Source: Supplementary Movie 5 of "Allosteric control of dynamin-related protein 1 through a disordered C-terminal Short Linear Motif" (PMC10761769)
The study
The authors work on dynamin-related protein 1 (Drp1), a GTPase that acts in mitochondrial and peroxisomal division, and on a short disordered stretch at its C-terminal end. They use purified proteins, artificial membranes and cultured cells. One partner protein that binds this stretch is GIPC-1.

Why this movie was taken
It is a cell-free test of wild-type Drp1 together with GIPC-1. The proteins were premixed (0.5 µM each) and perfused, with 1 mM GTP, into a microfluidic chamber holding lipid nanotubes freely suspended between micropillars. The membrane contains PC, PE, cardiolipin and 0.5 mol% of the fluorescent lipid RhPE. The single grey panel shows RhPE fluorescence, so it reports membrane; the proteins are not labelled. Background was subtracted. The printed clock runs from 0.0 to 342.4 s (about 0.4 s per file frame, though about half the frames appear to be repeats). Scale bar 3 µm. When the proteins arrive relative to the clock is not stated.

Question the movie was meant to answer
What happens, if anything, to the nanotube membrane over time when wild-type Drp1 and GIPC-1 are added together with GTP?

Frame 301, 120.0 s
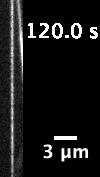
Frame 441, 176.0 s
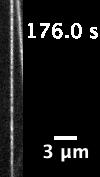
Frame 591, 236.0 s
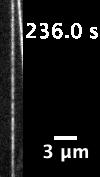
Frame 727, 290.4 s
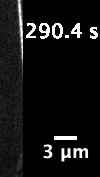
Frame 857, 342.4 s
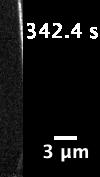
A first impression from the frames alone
The tube is lost in one step, and the break seems to lie away from the deepest visible constrictions. Seen: the main tube is intact at 266.4 s, collapsing at 267.2 s and gone by 268.0 s. In the one intermediate image the lower end is faintest and lipid is massed at the upper end. The most constricted sites, just below mid-length, had held for minutes about 30-38% below the adjoining membrane. A cut there should leave two stumps recoiling to opposite supports, but a one-sided gradient was recorded. Known: Drp1 has been reported to cut mostly between scaffold and bare membrane. Inference: the weak point may be set by a collar edge, the neck at the support or a local stress, and not by constriction depth. Rupture or detachment at the lower support would look the same, so the site is uncertain.

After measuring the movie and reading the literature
Tube broke low down, not at deepest dips
In this one tube, the single picture caught during collapse puts the break in the lower part of the tube or below the view rather than at the two narrowest-looking spots near mid-length, but it cannot tell whether the tube broke at another narrow spot, beside one, or at its support.

What cannot be tested comes first. This is one tube with one collapse frame; the proteins are unlabelled, neither support is in view, and the paper supplies no second GIPC-1 movie and no protein-free one. Cause and cut mechanism are therefore outside reach.

The tube is a freely hanging lipid cylinder on which Drp1 and GIPC-1 make dim, narrow stretches that drift a little and last until loss. Loss is real and abrupt: whole at 266.4 s, collapsing at 267.2 s, absent at 268.0 s. In the collapse frame lipid is 1.6-1.7 times its earlier level at the top and 0.2-0.35 over the lower part, with the remaining beads still in register. That is what one long exposure should record if an intact tube broke and its free end was drawn upward. A blend of two frames could not exceed 1, nothing is saturated, and the neighbouring tube stays in place.

The same measurement finds a case that can be seen: the tube of Movie 3 (ΔCT6) gives a U-shaped profile and leaves stumps at both ends. In the main movie no minimum exists at row 100, which is worse than the best fit in 36 of 36 settings, or at row 114, clearly worse in 35 of 36. Rows 101 and 115 are also the two deepest dips in the last 12-20 frames, though by a small margin (0.64 and 0.66 against 0.70-0.71 at rows 132 and 153), a difference absent over the last 60 frames. So the first reader's narrow claim holds: the break was probably not at the deepest visible dips.

The wider reading is open. The row-153 dip lies inside the allowed zone in all settings, but a window that wide would contain a dip 69-84% of the time by chance. A break below the view fits nearly as well. Movie 3 points mildly the other way: its break window contains the tube's one marked late dip, with chance overlap 0.21. The WT-alone tube of Movie 1 survives in all 488 kept frames, but that is one tube; the paper's 34% against 3% carries the causal case.

The paper shows this tube in Fig. 5e without a cut position, and shows collapse sequences only for other variants in Fig. 4a. PMC6286342 resolved Drp1 cuts with labelled protein, 26 of 35 at scaffold edges. This movie adds one coarse bound on one event, and neither confirms nor challenges that result.

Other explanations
1. Break at or beyond the lower support, or anywhere below the view. For: not rejected. Against: support not in view. 0.40.
2. Cut on a shallower visible dip, mainly row 153 (or 169, 132). For: row 153 lies in the allowed zone in 36 of 36 settings, 132 in only 12 of 36. In Movie 3 the window contains that tube's one marked late dip, row 63, which fell to about 0.75 from frame 88. Against: a random 20-row window contains a dip 69% of the time and a 32-row one 84%; Movie 3's overlap has chance 0.21; row 153 is slightly but measurably shallower than 101 and 115 late on. 0.33.
3. Cut at a collar edge or in bare membrane inside the view. Untestable without labelled protein. 0.15.
4. Cut at row 101 or 115 with odd recoil. Against: no minimum there (0.56 at rows 96-104, 0.42 beside it), no lower stump. Row 115 is less firmly rejected than row 101. 0.08.
5. Frame blend, rolling shutter, saturation. Against: ratio above 1 at top, no saturation, neighbouring tube in place; sCMOS camera reads these rows in milliseconds (established knowledge). 0.04.

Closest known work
Nearest opened: PMC6286342 (passages). Drp1 and GTP on membrane tubes; of 35 single fission events 26 left an intact scaffold (cut at scaffold edge) and 9 split it. Same: Drp1, GTP, tubes, cut-site question. Differs: labelled protein, many events, preassembled scaffolds, no GIPC-1. Left as new: only one coarse bound on break position in one GIPC-1 tube.
PMC10761769 (source, opened): same tube and fission; position not given.
PMC5576516 (search abstract only): tension-driven scission under BAR scaffolds.
PMC11617631 (search abstract only): fission of double-membrane tubes under tension.

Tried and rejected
- Linear V fit: bootstrap break row 116-240, too loose.
- An apparent preference for a break inside the view (delta chi-square 5.4) is not significant after calibration.
- My earlier statement that row 153 is as deep as rows 101/115 holds over the last 60 frames but fails over the last 12 and 20: corrected.
- My earlier inclusion of row 132 as an open site is weakened: it is inside the allowed zone in only 12 of 36 settings.
- Break/dip overlap as evidence: no better than chance here, 0.21 in Movie 3, uninformative in Movie 4.
- Movie 4 ratios in a check had a poor background and were discarded.

